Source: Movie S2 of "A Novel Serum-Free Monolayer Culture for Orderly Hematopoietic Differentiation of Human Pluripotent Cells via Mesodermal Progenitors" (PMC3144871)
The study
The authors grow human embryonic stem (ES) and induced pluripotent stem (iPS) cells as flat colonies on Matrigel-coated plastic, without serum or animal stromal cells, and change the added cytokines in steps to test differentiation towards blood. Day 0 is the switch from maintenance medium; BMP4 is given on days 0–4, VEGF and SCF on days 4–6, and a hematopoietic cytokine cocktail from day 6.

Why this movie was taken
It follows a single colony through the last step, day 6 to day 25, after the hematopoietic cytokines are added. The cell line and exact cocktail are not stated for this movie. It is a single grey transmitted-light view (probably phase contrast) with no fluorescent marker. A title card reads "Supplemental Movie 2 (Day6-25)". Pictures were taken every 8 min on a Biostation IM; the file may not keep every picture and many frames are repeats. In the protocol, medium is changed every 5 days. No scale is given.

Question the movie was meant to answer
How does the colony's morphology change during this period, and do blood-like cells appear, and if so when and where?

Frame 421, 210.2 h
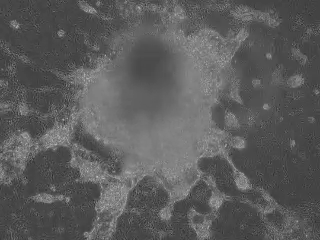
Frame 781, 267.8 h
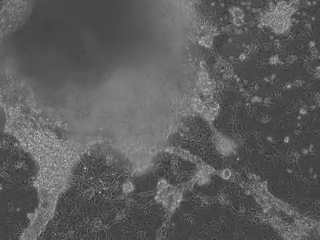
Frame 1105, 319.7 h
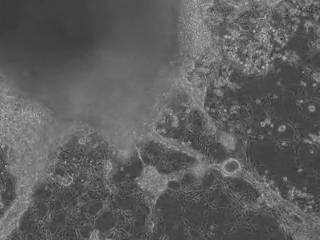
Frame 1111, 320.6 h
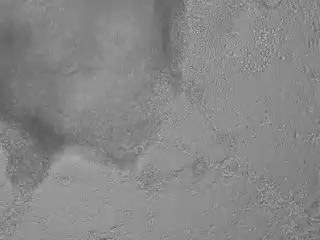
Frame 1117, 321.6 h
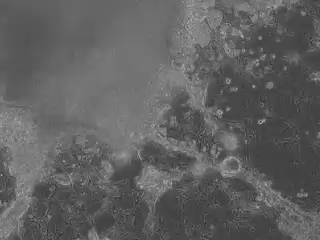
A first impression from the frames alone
A satellite clump enlarges into a lobed cluster beside the future first blood-like patch. Seen: a small compact body near the core at about 222–235 h becomes a larger grape-like cluster by about 248–268 h. From about 280 h round cells fill the space between it and the core margin, and the dense patch forms there by 319.7 h. The notes credit the core margin with the patch; this cluster is an alternative or second source. Inference: a detached fragment of apron could carry hemogenic cells, or the core and clump could create a favourable zone between them. Closeness does not prove descent.

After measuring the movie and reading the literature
The clump grew by merging and image zoom
One cell clump beside one human stem-cell colony looked as if it grew strongly, but three small clumps had joined and the picture was slowly enlarged by about 28%; the film gives no good sign that this clump was the source of the first blood-like cells, and cannot show where they came from.

What could not be tested comes first. The suggestion that this clump supplied blood-like cells needs single cells followed back in time. The film, as decoded, cannot do that, there is no blood marker, the clump runs off the top of the view, and neither other movie covers this stage.

The clump itself is real, but it is three bodies, in one event in one colony. At frame 451 three aggregates lie apart (244, 124 and 93 px). Two touch by frame 491-501 and the third joins at about 561-581. The lobes are the former bodies. Merging of cell aggregates is ordinary (PMC7387529).

The movie also magnifies. Between about frames 511 and 796 the whole picture enlarges evenly, starting and ending abruptly, by 1.277 in length and 1.63 in area; a synthetic 1% zoom was recovered as 1.03%. Frame differences step at the same times, and undoing the zoom leaves the surroundings nearly still. I infer an editing zoom. Corrected, the clump is flat from 501 to 621 (582 to 598 px) at one threshold and ends 1.3-1.6 times larger by 711, depending on threshold, against about 1.9-2.2 raw. So some real enlargement remains, cause unknown.

Where do round cells appear? By eye, a strand from the core margin and an arc below the clump carry many of them from frame 756 on. My first measure, with fixed boxes, favoured the margin, but the clump slid out of one box and inflated that contrast. Measured by distance, the result is near chance: 105 of 202 detections lie nearer the clump at 801-851, where 54% of the area does; then 109 of 252 against 52%, 187 of 386 against 49%, and 296 of 570 against 48% (repeated detections, not independent cells). Early density is about equal in all zones. Bright cover does rise in the mid gap and margin before it rises in the outer ring around the clump, and after the medium change at 1111 the margin side stays dense. Together this mildly favours the margin or its apron (about 50%), gives the clump no early excess, and leaves drift or scattered origin open.

The paper states that blood cells first emerge near the edge of the stratified zone, and PMC6062919 reports round cells from colony edges. None of the six figures shows this event.

Conclusion: a single merger, exaggerated by zoom, with no evidence that it is a source. The useful by-product is a warning about scale: sizes and movements across 225-270 h of this movie need correction.

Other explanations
A. Clump is a second source, about 12%. For: equal early dot density around it; rings fill to 0.86-0.89 later. Against: no early excess (105 of 202 against 54% of area; then 109 of 252 against 52%), no shedding burst seen in the sampled frames. Its upper side is outside the view.
B. Core and clump make a favourable zone between them, about 10%. For: the patch lies partly between. Against: early arc lies below the line joining them; cells also fill to the right. One clump, no contrast: untested.
C. Drift or settling of loose round cells, or cells born across the floor layer, about 28%. For: dots are spread evenly at 801-851; loose cells enter at the right/top from about 981. Against: rise is higher in mid gap and margin first.
D. Enlargement mainly by cell division, about 7%. For: x1.3-1.6 left after zoom correction. Against: at +14 flat from 501 to 621.
E. Clump is a torn-off piece of apron: untested; bodies are already separate by frame 411-451.

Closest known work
PMC3144871 (opened): same movie, emergence at the edge of the stratified zone; merging and zoom not described in passages read. PMC6062919 (opened, passages): human PSC monolayer, 'grape-like' clusters and round floating cells emerging from the edge of colony-like regions; same place of emergence, but those clusters are CD34/CD43-positive, whereas this one is merged aggregates of unknown identity. PMC7387529 (opened, passages): spheroid fusion as drop coalescence; same kind of event, other cells. PMC7180291 (abstract opening only): blood from iPS-sacs. Left as new: only that this movie has an unstated magnification over about 225-270 h and one satellite merger; no new biology.

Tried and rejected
A check failed on an argument. Region drift looked like tissue streaming until fitted as magnification. First zoom model removed a step baseline and gave 1.22 (clump 823 px at 711, a larger remaining growth); direct fit gave 1.277. Onset map in a check saturated, not used. Fixed rectangles in a check (mid gap 0.23->0.60, below clump 0.48->0.33->0.57) were contaminated by the clump sliding up out of the strip; replaced by distance zones in a check, which weakened the margin reading. A check is invalid: its core mask swallowed the clump. In a check clump and margin were hand-placed (circle, line). Lower-clump growth control failed; cover near it stayed flat at 0.22-0.27. Searches 21-23, 25-27, 32 found no report of satellite merging beside a blood-forming colony.

